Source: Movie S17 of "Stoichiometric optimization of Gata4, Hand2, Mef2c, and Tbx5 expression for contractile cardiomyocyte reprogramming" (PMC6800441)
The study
The authors use retroviruses to make mouse embryonic fibroblasts express heart transcription factors, aiming to turn them directly into cardiomyocyte-like cells. They compare single vectors carrying three or four factors in different orders, and mixtures of separate vectors, in medium containing TGF-beta inhibitors.

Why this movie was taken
It belongs to a set comparing three transductions: M-G-T, M-G-T plus a separate Hand2 vector, and M-G-T-H. This one is M-G-T, one vector encoding Mef2c, Gata4 and Tbx5, without added Hand2. The fibroblasts are from wild-type mice and were filmed live at day 18 after transduction. Single grey panel of transmitted light, apparently phase contrast (not stated); no fluorescent marker. The legend gives a 10X objective. No scale bar or clock is printed, and the frame interval is not stated; many of the file's frames are repeats.

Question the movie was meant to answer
Do any cells in this culture move spontaneously, and if so where, how strongly and with what rhythm?

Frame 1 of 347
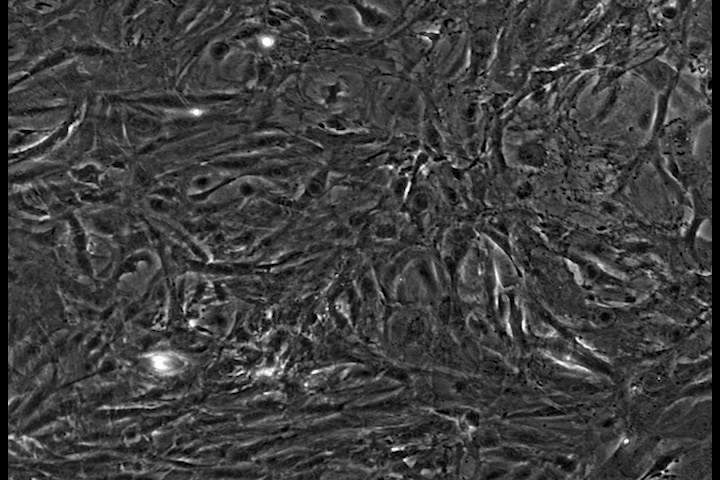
By day 18 these mouse embryonic fibroblasts have had over two weeks to respond to Mef2c, Gata4 and Tbx5, transcription factors that together can switch on cardiac genes and weaken the fibroblast programme. Because one vector carries all three, gene order helps set their relative protein levels; the TGF-beta inhibitors oppose the drift toward scar-like myofibroblasts that would compete with a heart fate. To beat by itself, a cell must assemble sarcomeres and also membrane channels and calcium stores that cycle: spontaneous depolarisation, calcium release, myosin pulling on actin, then calcium reuptake and relaxation. The movie asks whether any cell achieves this without added Hand2.

The culture is now a crowded, heterogeneous sheet. Long spindle cells lie in parallel bundles, especially along the lower side, while broad, flat cells with distinct nuclei spread among them, so neighbours are in close contact and any shortening cell would tug on others. A few strongly refractile bodies are probably rounded, thick or dying cells. Shape cannot identify the reprogrammed cells: elongated cells could be fibroblasts or cardiomyocyte-like, and no sarcomeres can be made out at this magnification. A single frame cannot show beating, so the test is whether a cell shortens and returns, repeatedly, against still neighbours.

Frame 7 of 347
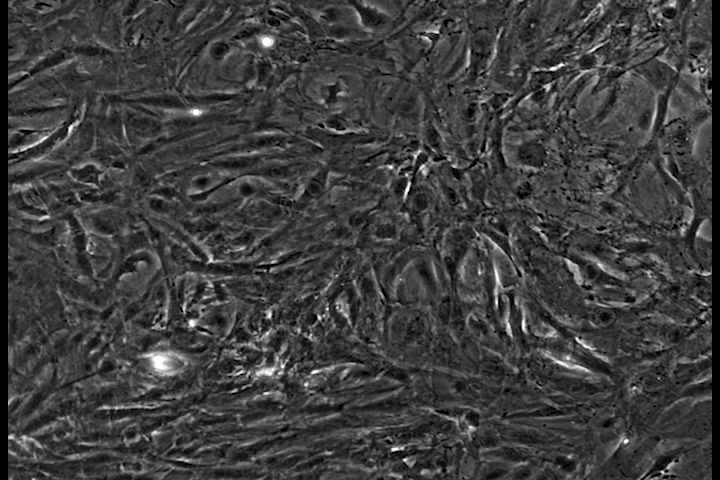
The granular, refractile patch above the lower spindle bundles is already moving, so some contractile activity is probably present here. In its upper part, small bright bodies and the bright, tapering cell beside them shift toward the bundles by frame 5 and swing back by frame 7; lower down, detail beside the brightest body slides along the bundles and starts to return. The shift is a small fraction of a cell width but local: the thick refractile cell, the flat nucleated cell and the bundles share only a slight sideways sway of the whole field, which is not biology.

A quick, reversible pull in one small area is what a heart-like cell would give: released calcium lets myosin pull on actin, then reuptake lets the stretched surroundings draw the cell back. Fibroblasts usually change tension over minutes, although real time is unknown here. One swing gives no rhythm, and the bright bodies may be dragged by a neighbour rather than contract themselves.

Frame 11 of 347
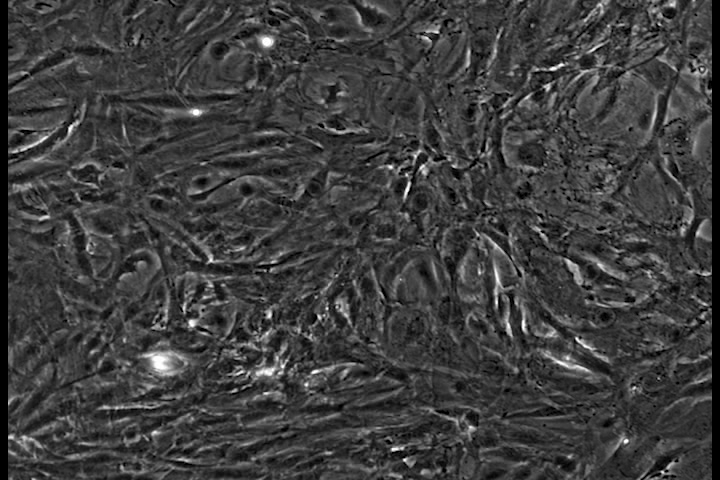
The upper part of the granular patch keeps moving while the rest of the sheet is quiet. Its bright bodies and the tapering cell carry on past their middle position, away from the lower bundles, and reach the far end of the swing at frame 11; the lower part of the patch settles back. The thick refractile cell, the flat nucleated cell and the dark spindle cell above do not follow.

A group of bodies swinging together suggests that one cell beneath or among them, or a few joined cells, is pulling on them all, rather than debris jostling at random. Which end of the swing is the contracted state cannot be told from displacement alone. The immobile neighbours mean the force is small or is taken up close by, in adhesions to the dish and in the crowded cells around the patch. The thick, refractile cell remains ambiguous: a piled-up, rounding or dying fibroblast would look much the same.

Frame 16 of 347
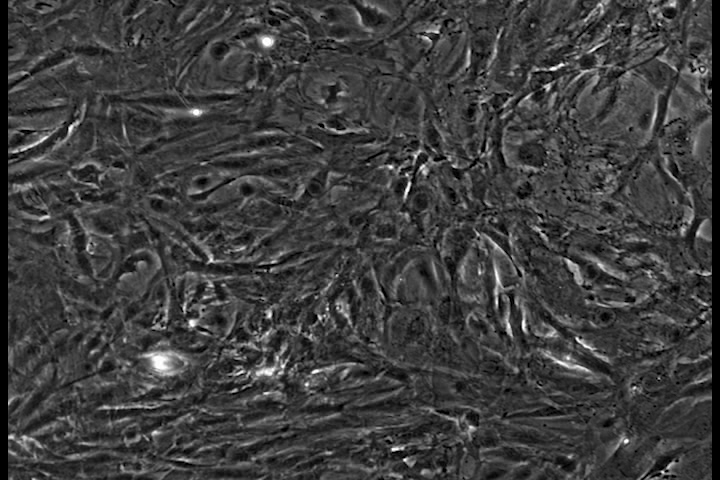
The upper part of the granular patch completes its first clear cycle: its bright bodies and the tapering cell come back from the far end of their swing and by frame 16 lie displaced toward the lower bundles again, as they were at frame 5. The lower part of the patch, the thick refractile cell and the dark spindle cell are quiet.

A second excursion in the same direction, from the same bodies, is the first sign of repetition, which a single jolt or a retracting fibroblast would not give. It fits a cell whose membrane and calcium stores recover quickly enough to fire again. No cell edge creeps and no body drifts to a new place, so migration through slow actin turnover is not what moves them. Toward the end a broad, flat cell well beyond the slanting cell may also begin to shift, but that change is still faint.

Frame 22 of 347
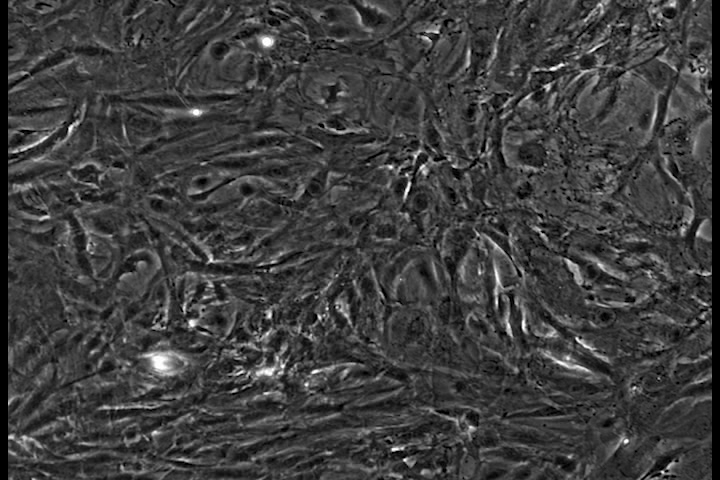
The dark spindle cell above the patch twitches, the clearest pull so far. At its end nearest the patch, where slender bright-edged processes meet it, the edge is abruptly drawn back toward the spindle's body and toward the lower bundles by frame 20, and stays displaced at frame 22. The rest of the spindle hardly moves, so the shortening is local and the far end is probably well anchored.

Several other cells move in the same interval: the streaked cell in the angle above the spindle, a broad, flat cell well beyond the slanting cell and, by frame 22, a spindle in the lower bundles. The upper patch meanwhile swings back from its bundle-side position. Separate sites moving in one culture mean that more than one cell is probably contractile with Mef2c, Gata4 and Tbx5 alone. Their near coincidence could be chance, pulls passed through attachments, or shared electrical firing; one event cannot separate these.

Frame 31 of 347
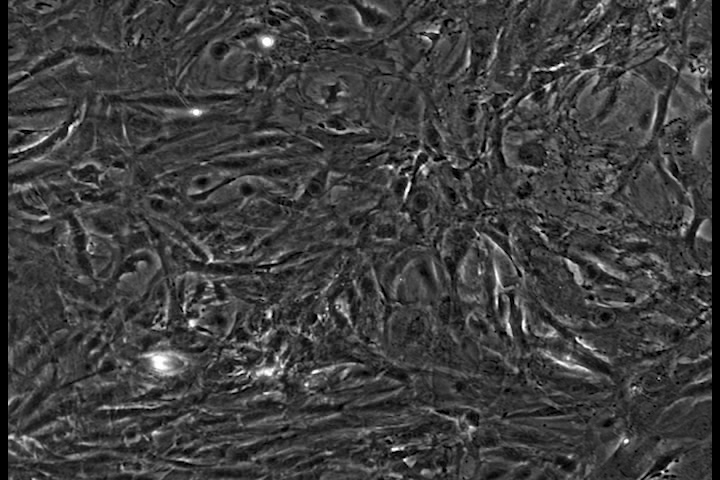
The dark spindle cell relaxes: its displaced end is nearly back by frame 26 and indistinguishable from rest by frame 29, so the pull reversed fully. In the lower bundles the spindle that moved at frame 22 takes longer. Its first point of movement swings back beyond rest while a second point along it shifts the other way, so the stretch between them draws together before easing, as if contraction reached one part of the cell after another.

The upper patch goes through another excursion away from the bundles, greatest near frame 26, and detail around the brightest body in the lower patch starts to shift. These sites neither start nor stop together, so no single wave is sweeping the sheet. Coupled fibroblasts could contribute to that: cocultured heart fibroblasts slowed and depolarised stem-cell-derived heart cells and made their beating irregular (PMC4736407). Nothing here tests coupling directly.

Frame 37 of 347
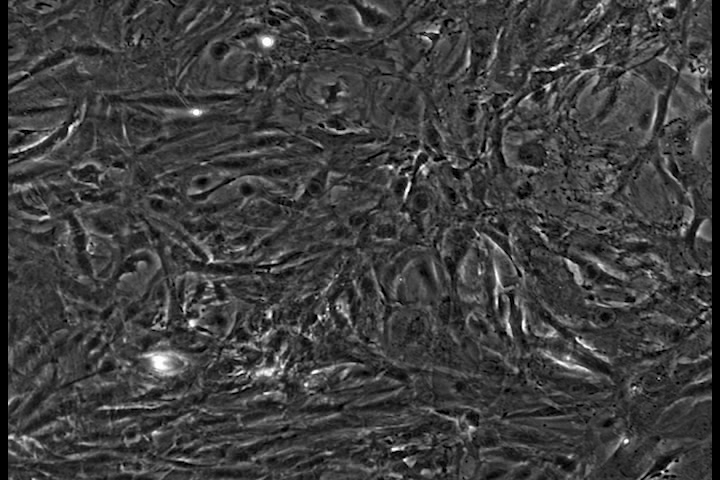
Several sites contract close together. The slender processes just beyond the dark spindle cell's end are pulled sideways at frames 35 and 37, the lower part of the granular patch shifts around its brightest body, and the upper part swings strongly toward the lower bundles. By frame 37 the streaked cell above the spindle twitches again and another spindle farther along the bundles starts to move.

This time the spindle's end itself moves only a little, unlike its strong pull near frame 20, so the processes beside it probably belong to a different contractile cell that merely tugs on it. The nearly simultaneous start in the processes and the lower patch could reflect joined cells pulling on each other or firing together. The thick refractile cell and the flat nucleated cell stay put, so the force does not spread through the whole sheet.

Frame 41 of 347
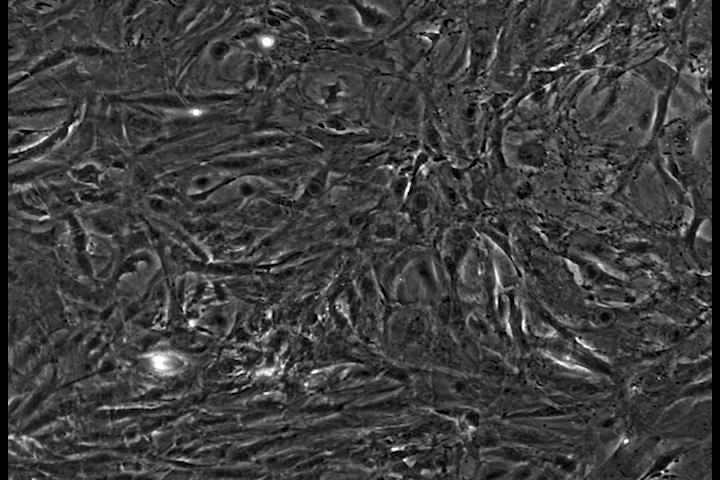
Most of the sites that pulled at the last step are relaxing, but not at one pace. The processes beside the dark spindle cell and the lower part of the granular patch have started back, and the upper patch has returned to its middle position, whereas the spindle farther along the lower bundles is still displaced at frame 41. The streaked cell above the dark spindle is easing.

The different recovery speeds may reflect how fast each cell clears calcium and lets myosin release actin, or how stiffly its neighbours pull it back; phase contrast cannot tell these apart. At the end of the interval, fine detail around the thick refractile cell begins to shift for the first time, too slightly to call a contraction yet. The flat nucleated cell and the broad arched cells elsewhere remain still, so movement is limited to particular cells.

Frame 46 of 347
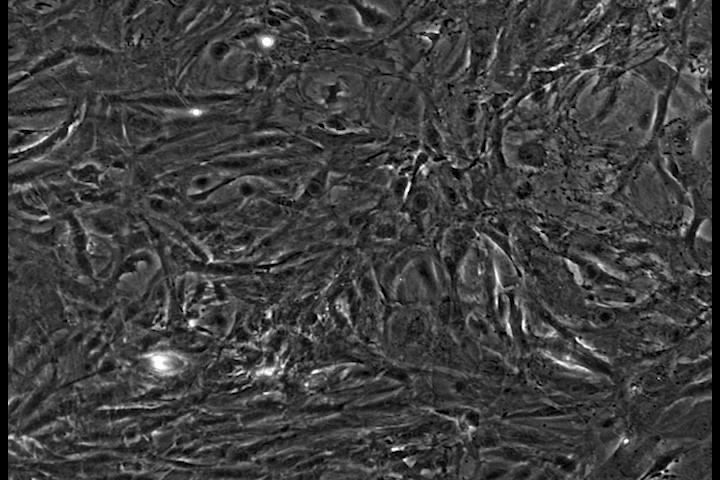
The thick refractile cell shifts, with the material beside it: by frames 44–46 its body is displaced slightly along the bundles and the adjoining edge moves at right angles to that. Its movement is much weaker than the dark spindle cell's, so it may be contracting feebly or being pulled by a thin neighbour. A broad, flat cell well beyond the slanting cell twitches again at frame 44.

The upper granular patch reaches the far end of its swing, away from the bundles, at frame 44 and is returning by frame 46. The brief smear between these positions comes from the file blending two successive pictures, so it marks real movement there but not a beat of its own. The spindle farther along the bundles is nearly relaxed. With the dark spindle cell quiet throughout, these cells are clearly not firing as one unit.

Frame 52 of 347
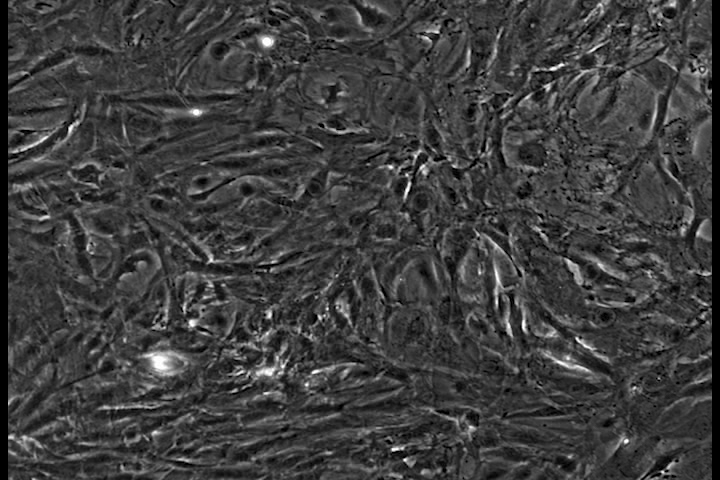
The spindle in the lower bundles that moved near frame 22 pulls a second time, strongly displaced by frame 52 and in the same direction as before. The same movement repeated at the same place supports a contractile cell that fires on its own, with a long rest between pulls. The thick refractile cell is still displaced at frame 50 and is only beginning to return at frame 52, so its single movement is slower than the dark spindle cell's.

The upper granular patch has come back toward the bundles, less far than on earlier swings, and then lingers there. Its excursions therefore vary in size as well as spacing. Uneven calcium release, a changing load from neighbours, or two cells pulling partly out of step could each cause that. The flat nucleated cell, the dark spindle cell and the broad cell beyond the slanting cell are at rest.

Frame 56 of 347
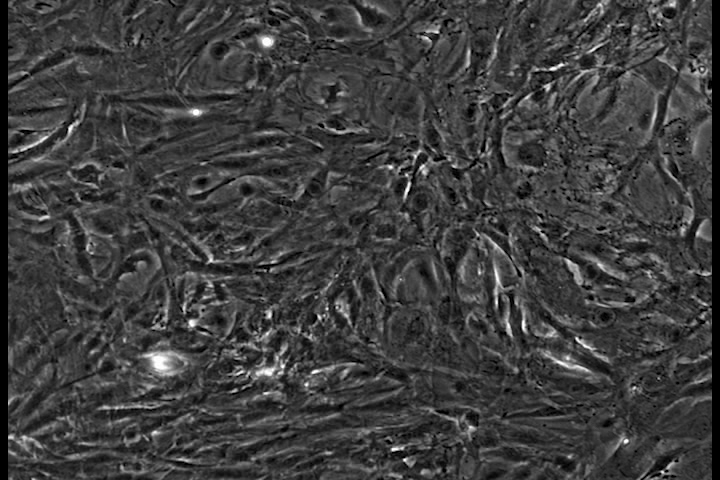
The thick refractile cell has returned to its earlier place by frame 56, so its slow displacement was reversible, and the spindle in the lower bundles is swinging back from its second pull. The lower part of the granular patch makes a small movement of its own around the bright prongs above its brightest body, while the upper part lingers near its bundle-side position.

The dark spindle cell is quiet, and the broad, arched cells in the middle of the sheet hold their outlines. Those arched cells are probably well-spread fibroblasts, keeping a steady tension through non-muscle myosin and firm adhesions. That tension lasts without a beat-like calcium cycle, so a taut outline by itself is no sign of heart-like contraction. The contrast with the moving cells is useful: contractile behaviour belongs to particular cells here, not to the sheet as a whole.

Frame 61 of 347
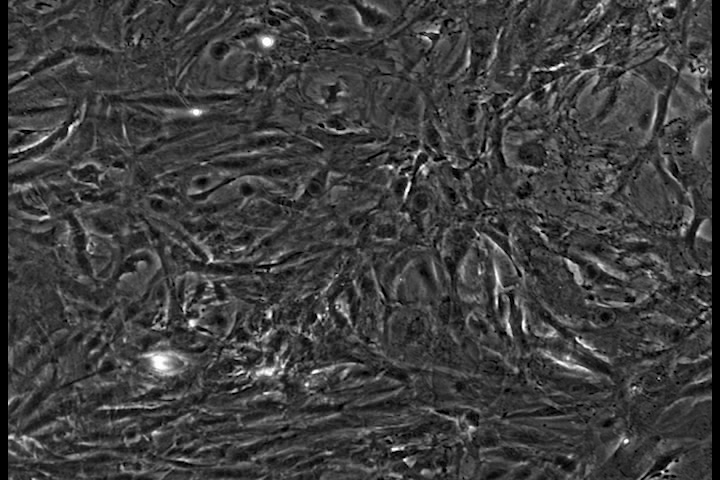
The streaked cell above the dark spindle cell and the broad, flat cell well beyond the slanting cell both twitch by frame 59 and are easing by frame 61. Each has moved before, so both are probably contractile, but they do not always move together: the flat cell pulled near frame 44, when the streaked cell was quiet. Shared timing now could be chance or a passing influence between them.

In the upper granular patch, bodies leave their bundle-side position, and fine detail briefly breaks into closely spaced stripes. Those stripes arise because the file combines lines from two successive pictures, so they show that the detail moved between them; they are not sarcomeres. The spindle in the lower bundles is still rebounding past its resting place, as it did after its first pull. The thick refractile cell and the dark spindle cell are at rest.

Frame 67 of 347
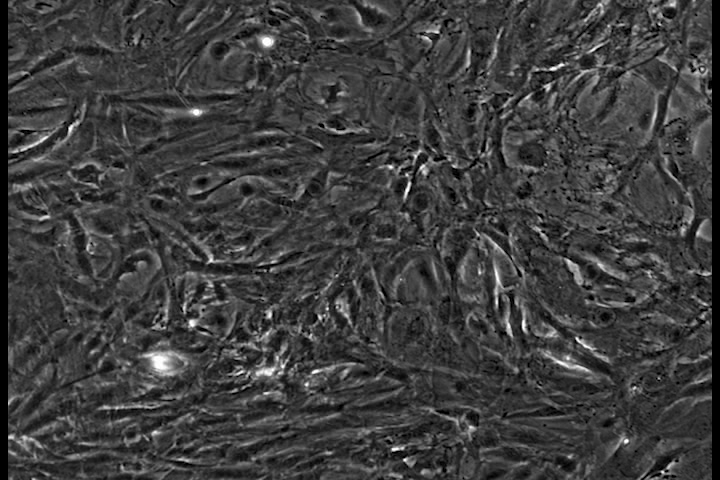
The dark spindle cell starts a second strong twitch. Its end near the granular patch is quiet through frame 65 and by frame 67 is displaced toward the lower bundles, as in the pull near frame 20; the junction with the slanting cell is tugged as well. The same end moving the same way after a long rest is good evidence that this cell contracts repeatedly and by itself.

The upper patch goes through another full excursion away from the bundles, greatest at frame 65, and has started back by frame 67. It has therefore cycled several times between two pulls of the spindle, so the neighbours keep different rhythms. Each cell probably sets its own pace by its membrane currents and calcium release, with too little electrical coupling for the faster one to capture the slower. The thick refractile cell and the flat nucleated cell are still.

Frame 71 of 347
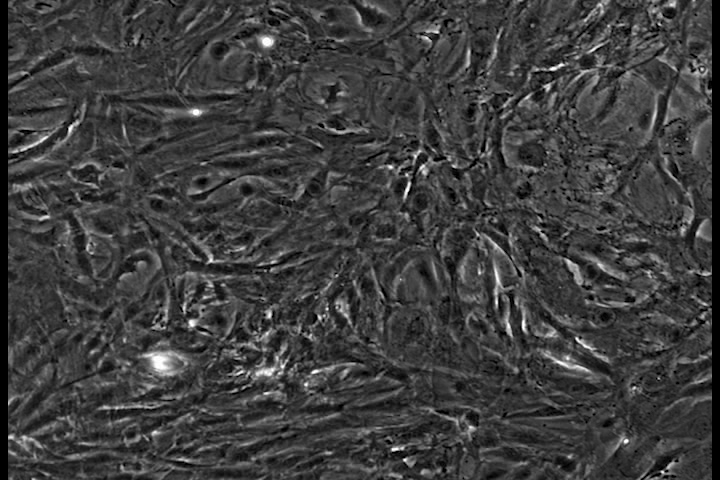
The dark spindle cell reaches the peak of its second twitch at frame 71, with its end pulled about as far as in the first, so its force per beat is probably similar. The slender processes just beyond that end now pull too, and the lower part of the granular patch shifts along the bundles, as those two sites did together near frame 35.

The processes and the lower patch moving together again suggests that they are linked, by attachment or by shared firing, while the spindle joins them only this time. Near frame 20 it pulled without the processes, and near frame 35 the processes pulled with hardly any movement of the spindle. Two contractile cells side by side with separate rhythms would meet like this now and then. The upper patch is passing through its middle position, and the thick refractile cell is still.

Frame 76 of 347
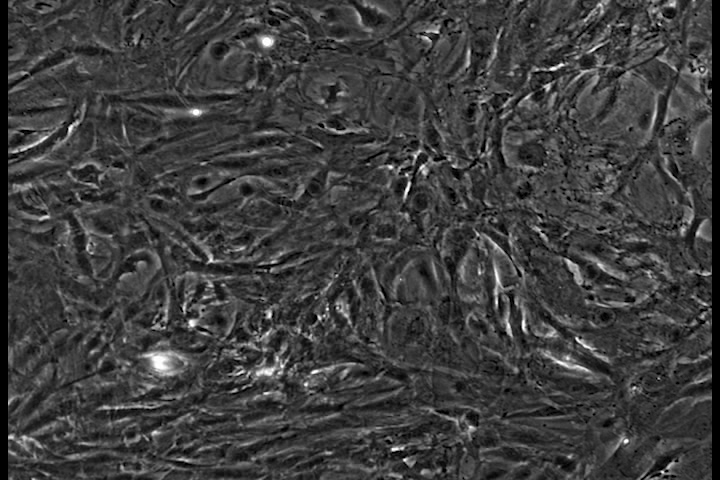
The dark spindle cell relaxes from its second twitch, with its end about halfway back at frame 74 and nearly at rest by frame 76. The slender processes beside it recover slightly later, while the lower part of the granular patch is at its greatest displacement. The upper patch swings toward the lower bundles and the streaked cell above the spindle twitches again.

The spindle's excursion has the shape of a beat: rapid pull, brief peak, somewhat slower return and no lasting change in position. In a heart-like cell the return would follow calcium reuptake, release of myosin from actin and recoil of stretched adhesions. The staggered peaks from spindle to lower patch could mean a pull passed mechanically through the crowd, or a slowly conducted signal; displacement alone cannot decide. The thick refractile cell and the flat nucleated cell do not follow.

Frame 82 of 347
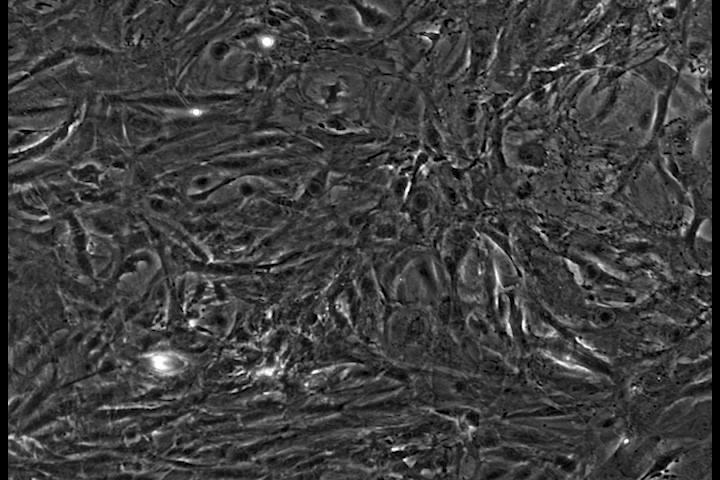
The spindle farther along the lower bundles pulls a second time: it starts to move at frame 80 and is well displaced by frame 82, in the same direction as near frames 37–41. Recurrence in a cell some distance from the granular patch shows that contractile cells are scattered, not confined to one cluster.

The dark spindle cell and its neighbouring processes are at rest. The lower patch holds its displacement until frame 80 and has recovered more than half of it by frame 82, which is slower than the dark spindle's relaxation. The upper patch leaves its bundle-side position and swings away again. Slow recovery may mean sluggish calcium clearance in an immature cell, or several cells releasing one after another. The thick refractile cell and the flat nucleated cell remain still.

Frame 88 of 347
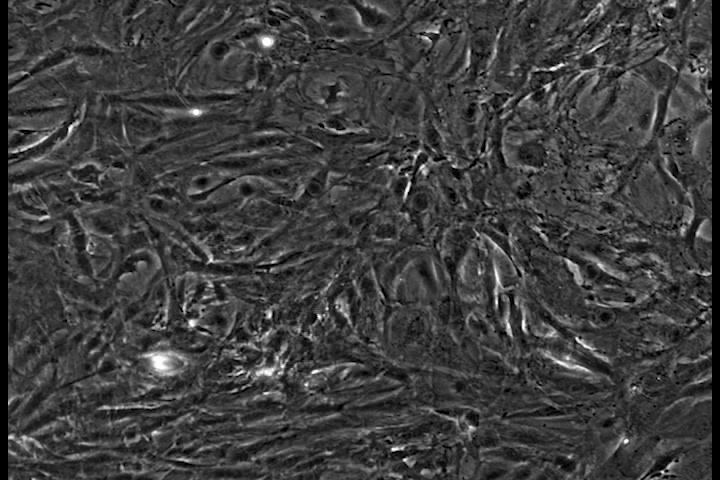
The upper granular patch reaches the far end of another swing away from the lower bundles at frame 86 and is starting back by frame 88. Fine striping there in the latest frame is the file combining two successive pictures of moving bodies, so it confirms motion but should not be counted as a separate beat. Its full excursions away from the bundles have recurred every fifteen to about twenty file frames, a fairly steady but not exact rhythm.

The streaked cell above the dark spindle twitches once more, at frame 86, and the spindle farther along the lower bundles is relaxing. The dark spindle cell, the thick refractile cell and the flat nucleated cell are at rest. A continuing rhythm beside resting neighbours suggests a local pacemaker, through spontaneous depolarisation or store calcium release, that does not drive the cells around it.

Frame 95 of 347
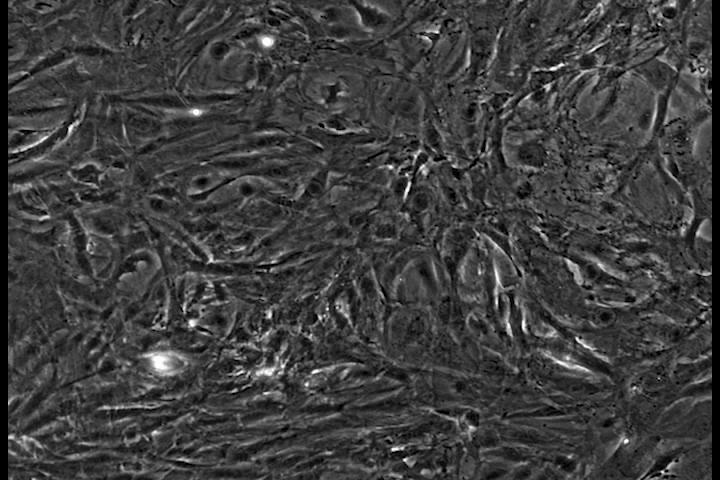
The spindle in the lower bundles pulls for a third time, displaced by frame 91 about as far as in its two earlier pulls and already easing by frame 95. The broad, flat cell well beyond the slanting cell also twitches at frame 91. The spindle's gap since its last pull is longer than the one before, so it fires repeatedly but not at a fixed interval.

The upper granular patch returns from the far end of its swing and moves past its middle position toward the bundles, and the lower part gives a brief movement near frame 89 before settling. The spindle farther along the bundles has relaxed. In each case the cell regains its place, which fits contraction followed by relaxation and argues against migration. The dark spindle cell, the thick refractile cell and the flat nucleated cell hold still.

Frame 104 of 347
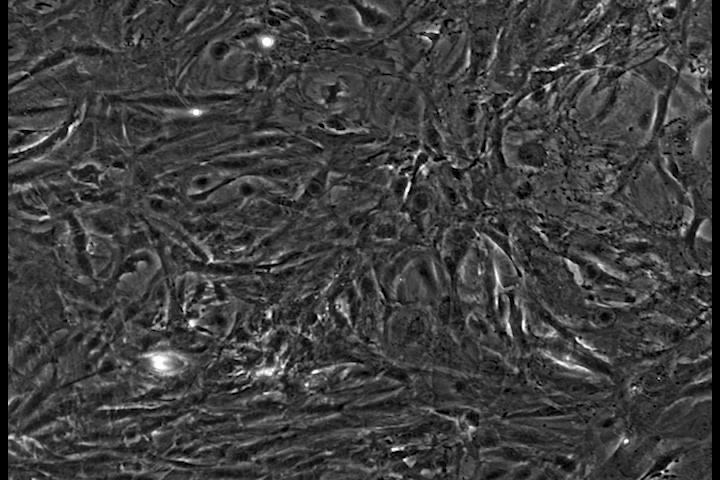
The slender processes beside the dark spindle cell begin a third pull at frame 104, after near-rest since about frame 80, while the upper granular patch swings from its bundle-side position near frame 97 to the far end of its travel. The processes moved near frames 35 and 71 as well, so their pulls are spaced by a little over thirty file frames; the upper patch has cycled about twice as often.

Two rhythms within a short distance imply separate pacemakers, or a slower cell that responds to only some of the faster one's beats. In the lower bundles the spindle rebounds past its resting place, as after its earlier pulls, and material near the thick refractile cell's side of those bundles shifts slowly and weakly. That weak shift has not been seen before, so it could be passive. The thick cell and the flat nucleated cell do not move.

